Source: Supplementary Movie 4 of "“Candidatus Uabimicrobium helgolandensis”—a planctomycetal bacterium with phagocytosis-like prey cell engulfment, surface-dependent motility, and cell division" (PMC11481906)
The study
The authors film "Ca. Uabimicrobium amorphum", a bacterium that can be mistaken for a small amoeba under the microscope, and compare its shape, movement, feeding and division with those of two real amoebae, Hartmannella sp. and Squamamoeba japonica. They want criteria for telling such bacteria and amoebae apart.

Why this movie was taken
It is the amoeba comparison for behaviour towards bacteria. It shows Squamamoeba japonica CCAP 1493/1, a eukaryotic amoeba about 6 µm in size, in a culture that also contains bacteria. Single panel, no genetic change or fluorescent marker described; the image looks like phase contrast, but the method is not stated for this movie. There are 46 frames; the printed clock runs from 00:00:00 to 00:45:00, read here as hours:minutes:seconds, so about 1 min per frame. Scale bar 5 µm. Identification rests on the caption and file order; no label in the frames names the organism. The legend directs attention to the elongated cell in the middle of the image.

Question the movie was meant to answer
How do these amoebae behave towards nearby bacteria, and what changes in cell shape and position go with it?

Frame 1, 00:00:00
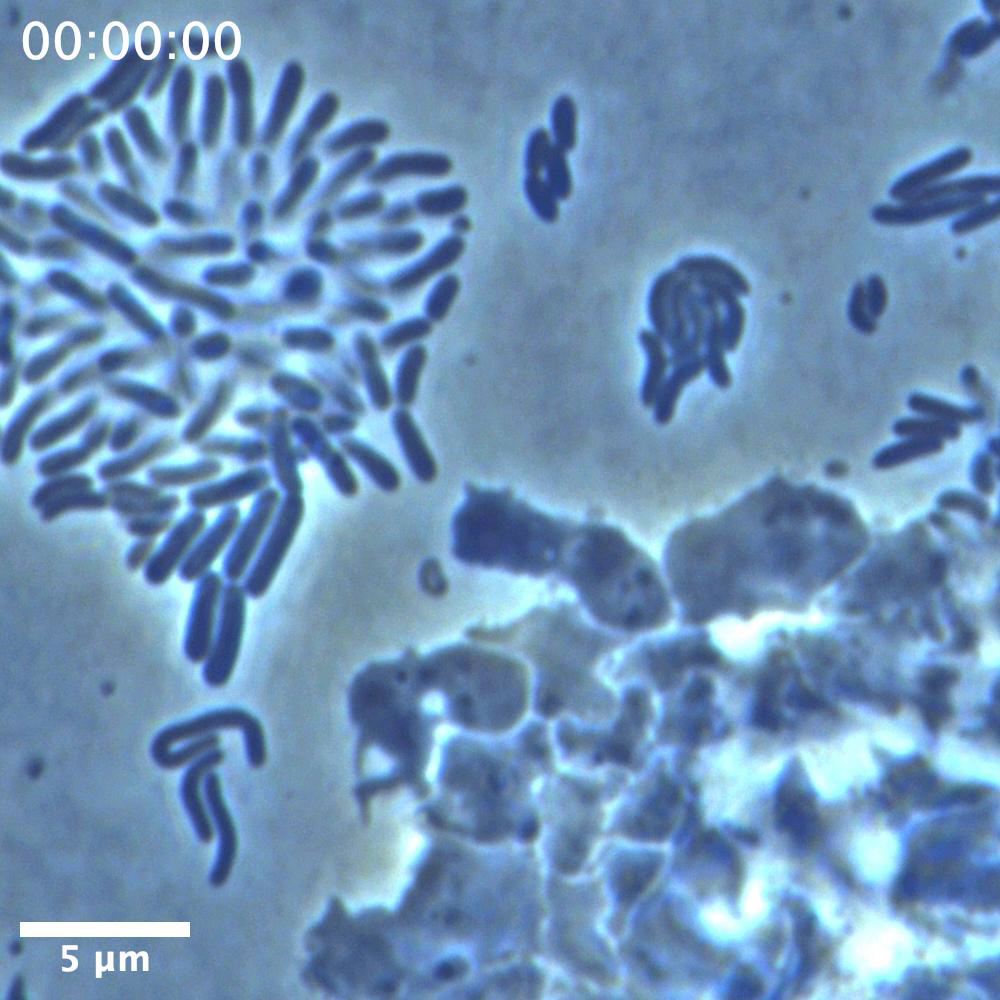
Two populations share this surface: rod-shaped bacteria, which grow and divide into tight microcolonies, and *Squamamoeba japonica*, a tiny amoebozoan that could eat them. Amoebae of this kind generally crawl by pushing actin-rich cytoplasm into a flat leading edge while actomyosin contraction retrieves the rear. They feed by wrapping membrane around prey, sealing it in a phagosome and digesting it. *Squamamoeba* is thought to carry a coat of minute scales; whether that coat limits contact with prey cannot be judged here. The movie asks whether the amoebae meet, ignore or engulf bacteria, and how they deform as they do so.

At the start, the amoebae are crowded together, flattened and pressed edge to edge, with a denser mass behind them. The rods are mostly outside the crowd, in one large colony and several small clusters. The central elongated amoeba, about 7 µm long, extends from the crowd's margin to within about 1 µm of the large colony. It is pinched at mid-length between a dense, ragged-edged outer end and a rounder, granular inner part. The ragged end is probably its active front, but one frame cannot show direction, nor rule out two touching cells. No rod is visibly being engulfed.

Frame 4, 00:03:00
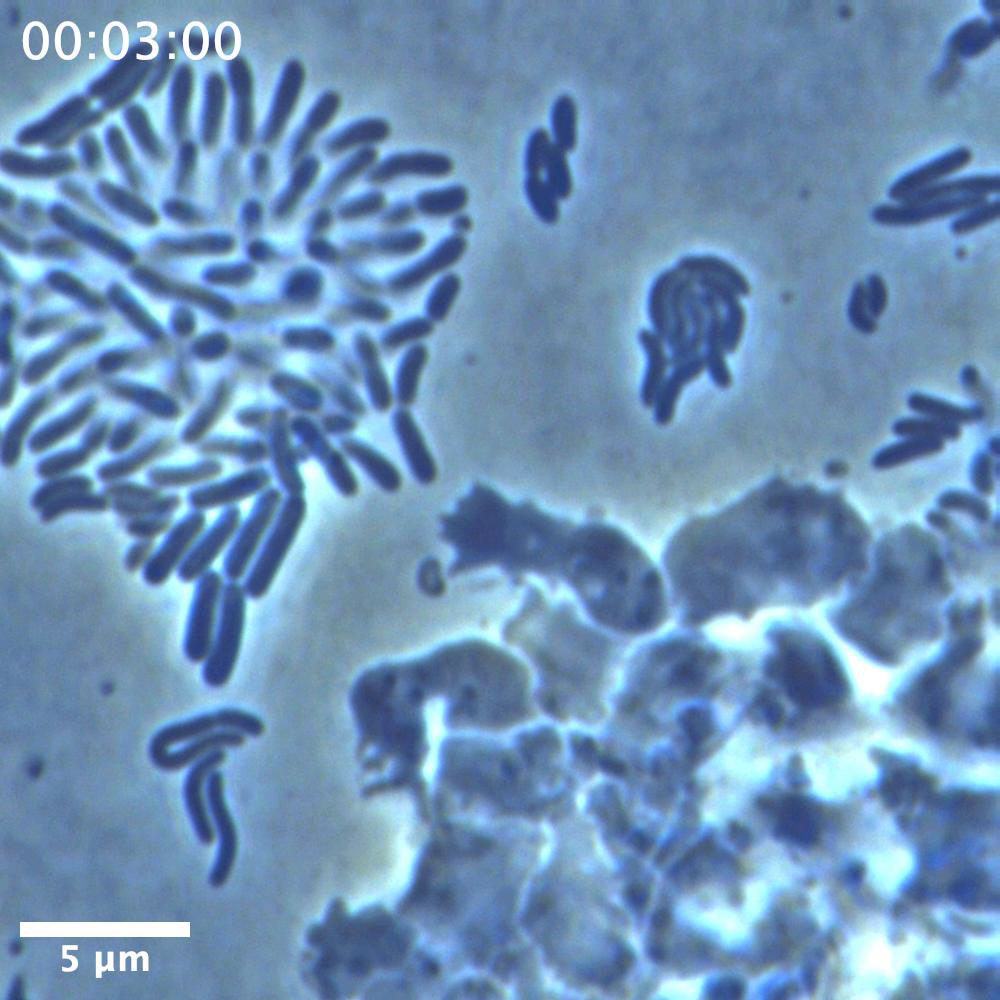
The central amoeba is probing with its outer end rather than crawling. Over three minutes that end breaks up into several short, pointed projections, and its tip moves only about 0.4 µm toward the large colony, while the rounder inner end stays almost in place. Local actin polymerisation probably drives these short subpseudopodia, and without matching retraction at the rear the cell stretches. The two halves stay joined through a smoother neck, which favours a single cell over two touching ones.

Inside the crowd, remodelling is faster. Neighbours round up and pull apart, opening gaps where they had been pressed together, while the broad amoeba beside the central one barely shifts. Probably cells are renewing and releasing adhesions at different rates.

The colony rods hold their positions and none is visibly taken up. One long, hooked rod away from the amoebae swings its bent end back and forth: half-straight at 00:01:00, bent again at 00:02:00, nearly straight at 00:03:00. That movement needs no amoeba contact.

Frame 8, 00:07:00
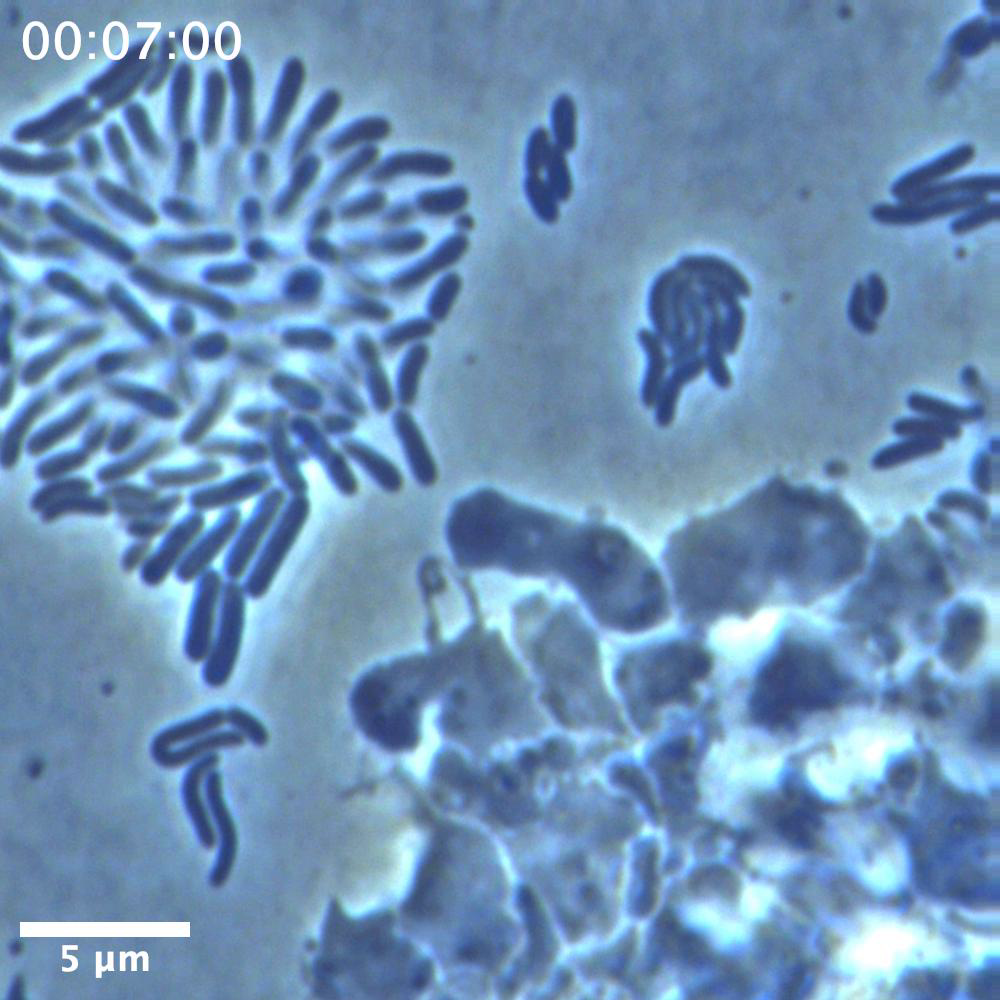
The central amoeba has stopped probing: it withdraws its pointed subpseudopodia by about 00:05:00 and leaves a smooth, blunt lobe, with the tip no nearer the colony. Probably local actin networks disassembled and cortical tension smoothed the surface. The ragged end was therefore a passing state rather than a steady leading edge, although the cell keeps its dumbbell shape.

The hooked amoeba below it becomes the active one. It pulls in and rounds its ragged end while its opposite side, facing the central cell, puts out two thin processes about 2 µm long, one reaching a small, unidentified ring-like particle. The body has not retreated from that particle, so extension, probably by bundled actin, fits better than retraction fibres. The contact could be adhesion or sampling; no uptake follows yet.

The colony rods remain almost in place. The hooked rod keeps flicking, bent at 00:04:00 and nearly straight by 00:06:00; probably its end pivots at a division junction.

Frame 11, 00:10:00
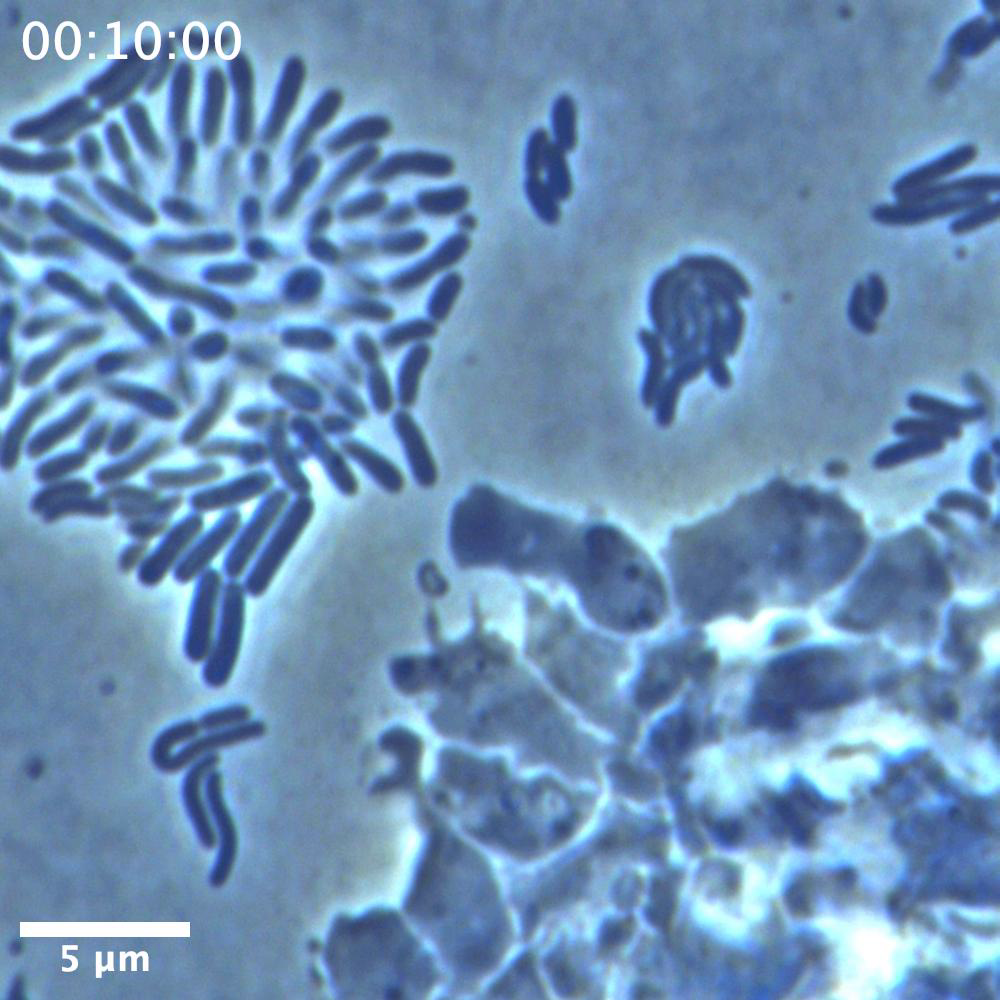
The hooked amoeba is shifting its mass away from open ground and into the crowd. Its dense outer lobe shrinks minute by minute to a small knob, while its thin, flat body spreads inward about 2 µm between its neighbours. Contraction probably squeezes cytoplasm out of the lobe as actin extends the inner edge. The ring-like particle stays outside, so no uptake followed that contact. One process lengthens and curves toward the central cell until 00:09:00, then is mostly lost; the other thins. That leaves sampling unproven and makes trailing, adherent threads more plausible than I suggested.

A cell below pushes out a dense, branching lobe that curls into a claw by 00:10:00, enclosing no rod.

The central amoeba holds its place and dumbbell form, but its outer end becomes angular again and a dense oval body about 1 µm long becomes distinct in its inner half, possibly a vacuole or the nucleus, or simply better focused.

The colony rods remain uneaten. The hooked rod's end segment now lies straight along its limb with a gap at the joint, supporting a division-site hinge.

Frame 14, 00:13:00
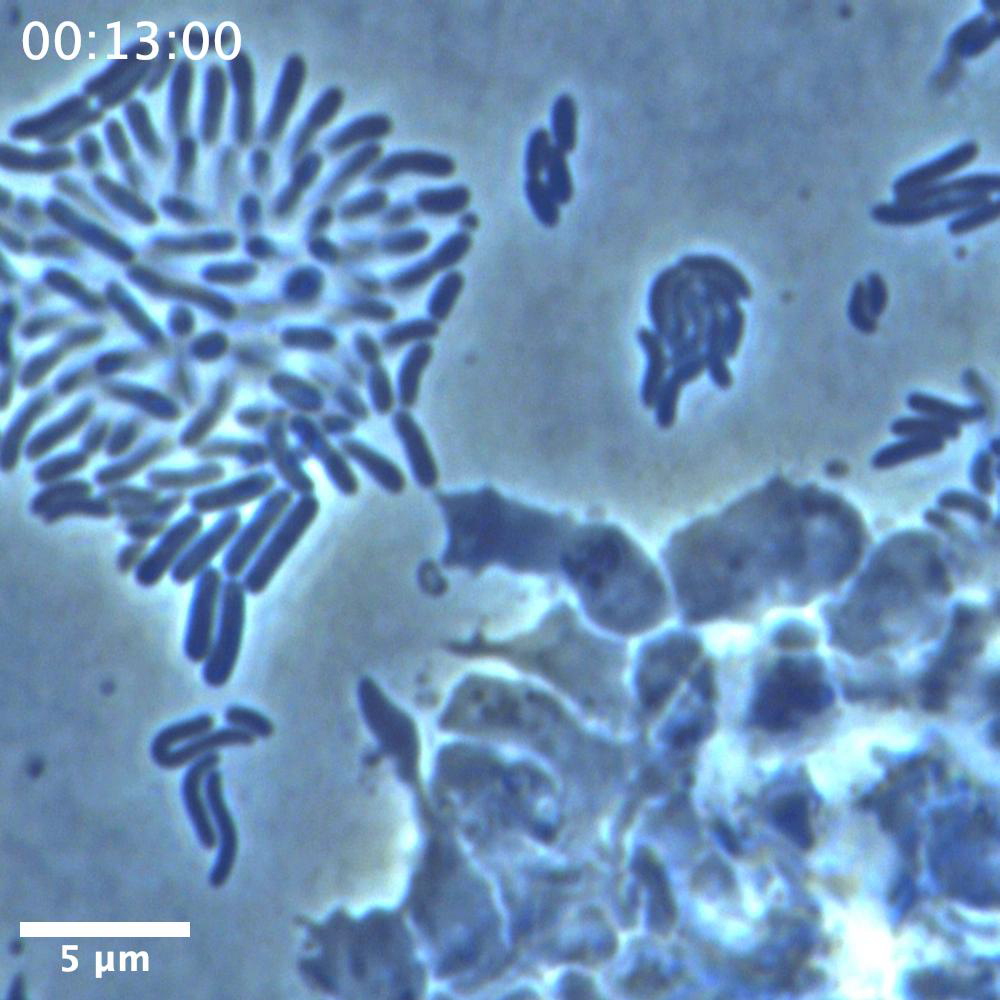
The central amoeba has resumed probing and now reaches the colony. Its outer end is still smooth at 00:11:00, then becomes angular with a concave front edge by 00:12:00. One pointed corner comes up to the nearest rod and the other lies beside the ring-like particle. The rod does not move and no cup forms around it, so this is contact or near-contact, not feeding. Local actin growth probably drives the points while the rear stays anchored. Cytoplasm shifts inside as well. By 00:11:00 a pale vesicle moves about 1 µm from the neck into the outer lobe, and dark granules leave the rear pole and crowd around the dense oval body. That body's patchy look therefore leaves both nucleus and vacuole possible.

The claw was no feeding cup: it opens, shoots out a branched spike by 00:12:00 and becomes a smooth blade on a narrow stalk. The hooked amoeba absorbs its knob and draws its margin in about 1.5 µm, while the neighbour facing the central cell puts out a thin process. Farther along the margin, another cell turns ragged in the last minute.

The hooked rod's short end segment shifts away across a clear gap, supporting daughter separation.

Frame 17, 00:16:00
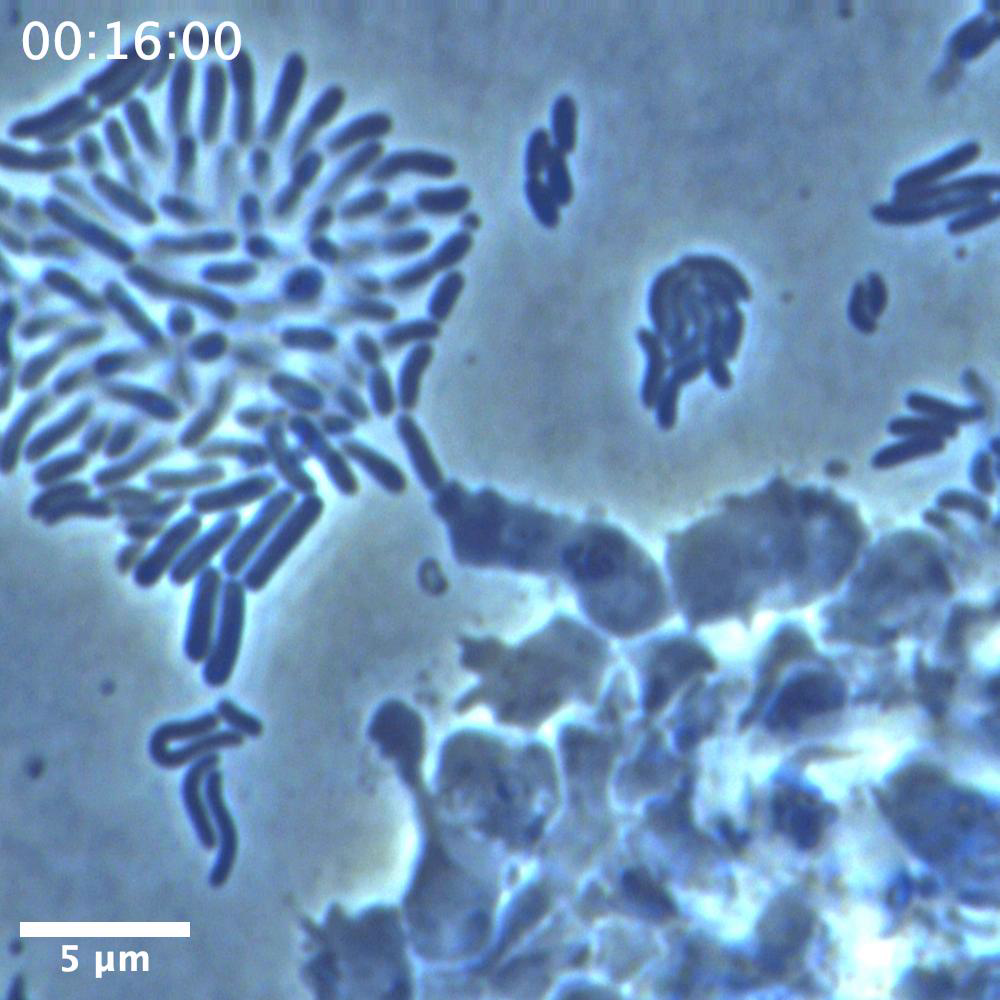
The central amoeba has turned its near-contact into firm contact with one colony rod, the first clear sign that an amoeba acts mechanically on a bacterium here. Its upper corner closes on the rod's near end by 00:15:00. By 00:16:00 it holds that end with a dense knob and the rod has shifted about 0.2 µm toward the amoeba, while neighbouring rods stay put. Adhesion and slight contractile pull would explain this, although rod tilting is possible. No membrane cup is visible. The corner beside the ring-like particle is withdrawn, leaving the particle behind. The neck fills out and the pale vesicle returns to it at 00:16:00, so cytoplasm is being exchanged between the halves past an anchored rear.

The hooked amoeba draws its outer margin into the crowd at about 1 µm per minute, some 3 µm in all, probably through adhesion release and contraction. Its neighbour's thin process broadens into a blade, then a ragged, multi-pointed front. The former claw turns jagged, then rounds into a stalked knob, again without prey. The ragged cell farther along extends a thin spike of about 2 µm by 00:15:00, which shortens within a minute.

The hooked rod's end segment swings but stays close, so the daughters may still be tethered.

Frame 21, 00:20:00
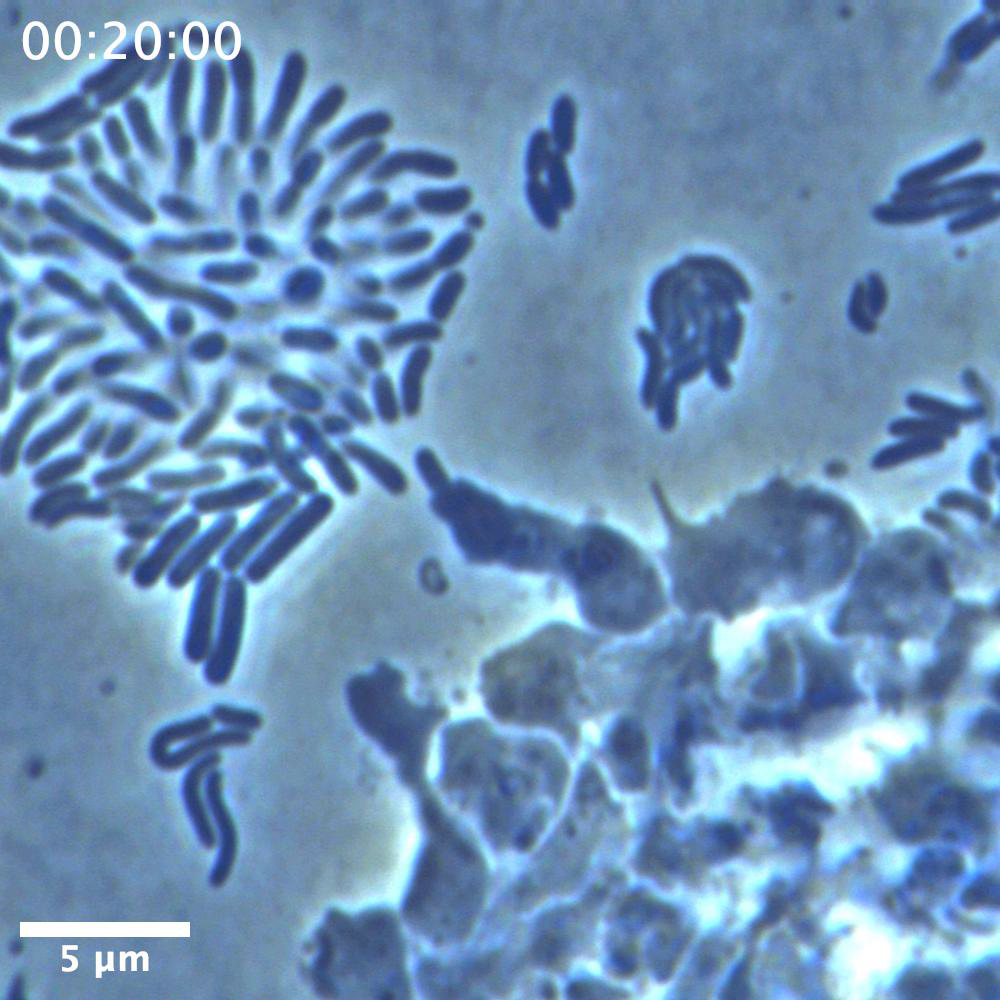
The central amoeba is now probably taking in the colony rod end-first, the first likely feeding event in this movie. The rod's exposed length falls from about 2.4 to 1.3 µm as its free end moves about 1.1 µm toward the amoeba and out of line with its colony neighbours. It moves in by 00:17:00, slips back about 0.4 µm at 00:19:00, then goes deeper, as if traction and grip compete. Actin-driven membrane advance with actomyosin pull would explain this; the amoeba's tip hardly advances, so the rod is mostly drawn inward. Tilting or sliding beneath the cell remains possible, and no closed phagosome is visible.

The dense inner body is compact and round, with a faint ring inside. Another marine amoeba of similar size has one round nucleus with a central nucleolus (PMC9307759), so a nucleus fits, though a vacuole is not excluded.

The broad neighbour shoots out a thin spike of about 1.5 µm between 00:18:00 and 00:19:00; its tip passes the former margin, indicating extension. The stalked knob expands into a changing, notched lobe, while the ragged cell smooths and withdraws its points, neither visibly enclosing a rod.

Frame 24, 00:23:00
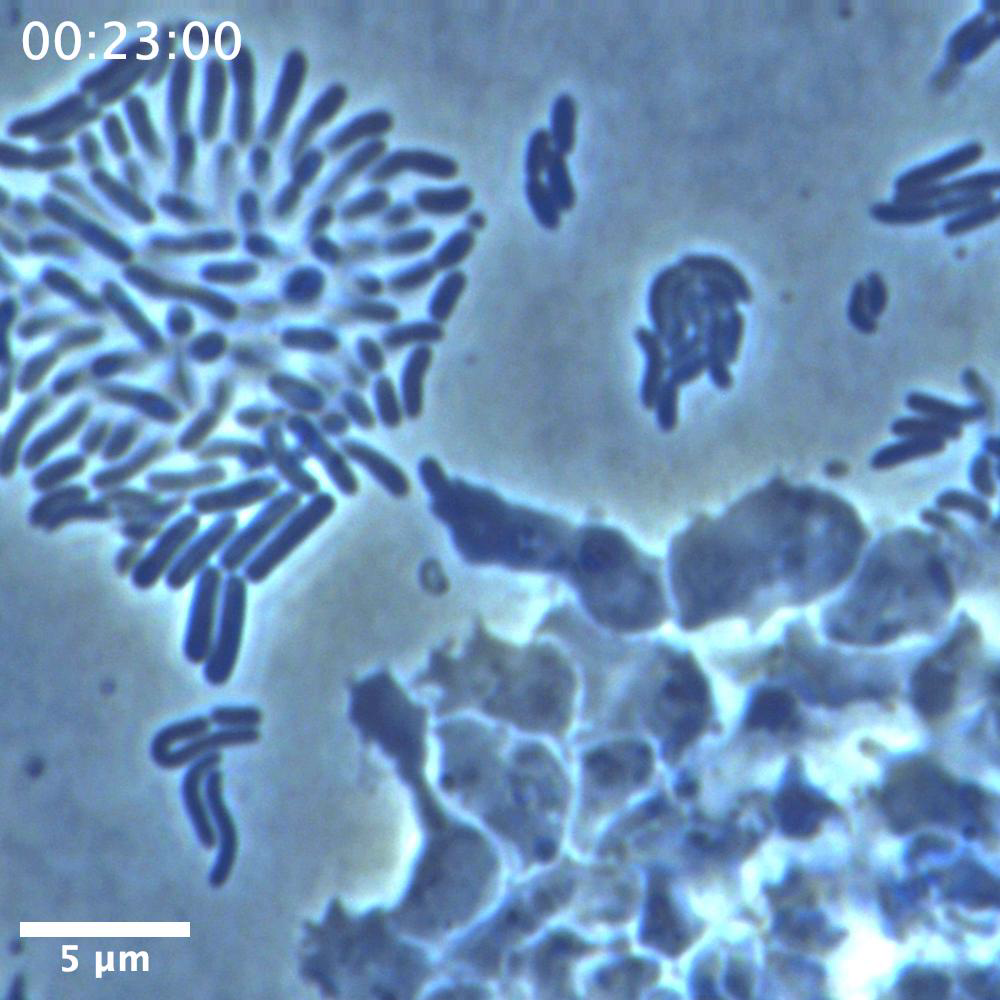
The central amoeba still grips its rod but has not yet swallowed it: at 00:21:00 the rod slips back out by about 0.8 µm toward the colony, then is drawn in again by 00:22:00 and slightly deeper by 00:23:00, leaving roughly 1 µm exposed. This reversal supports competing traction and slippage, probably with adhesion failing and re-forming as actin and myosin pull. It also makes an already sealed phagosome unlikely. The outer half tapers toward the rod, while the small body near the neck, perhaps a vacuole, shows dark granules around a pale core and the dense inner body stays put.

The broad neighbour's spike is transient: it shrinks to stubs by 00:21:00, and that side rounds off. The cell below the central amoeba does the opposite, spreading almost 2 µm into open ground as a ragged, then spiky margin, without touching a rod. The lower ragged cell also regrows points. Several crowd cells flatten into closely fitted polygons, probably by renewed spreading.

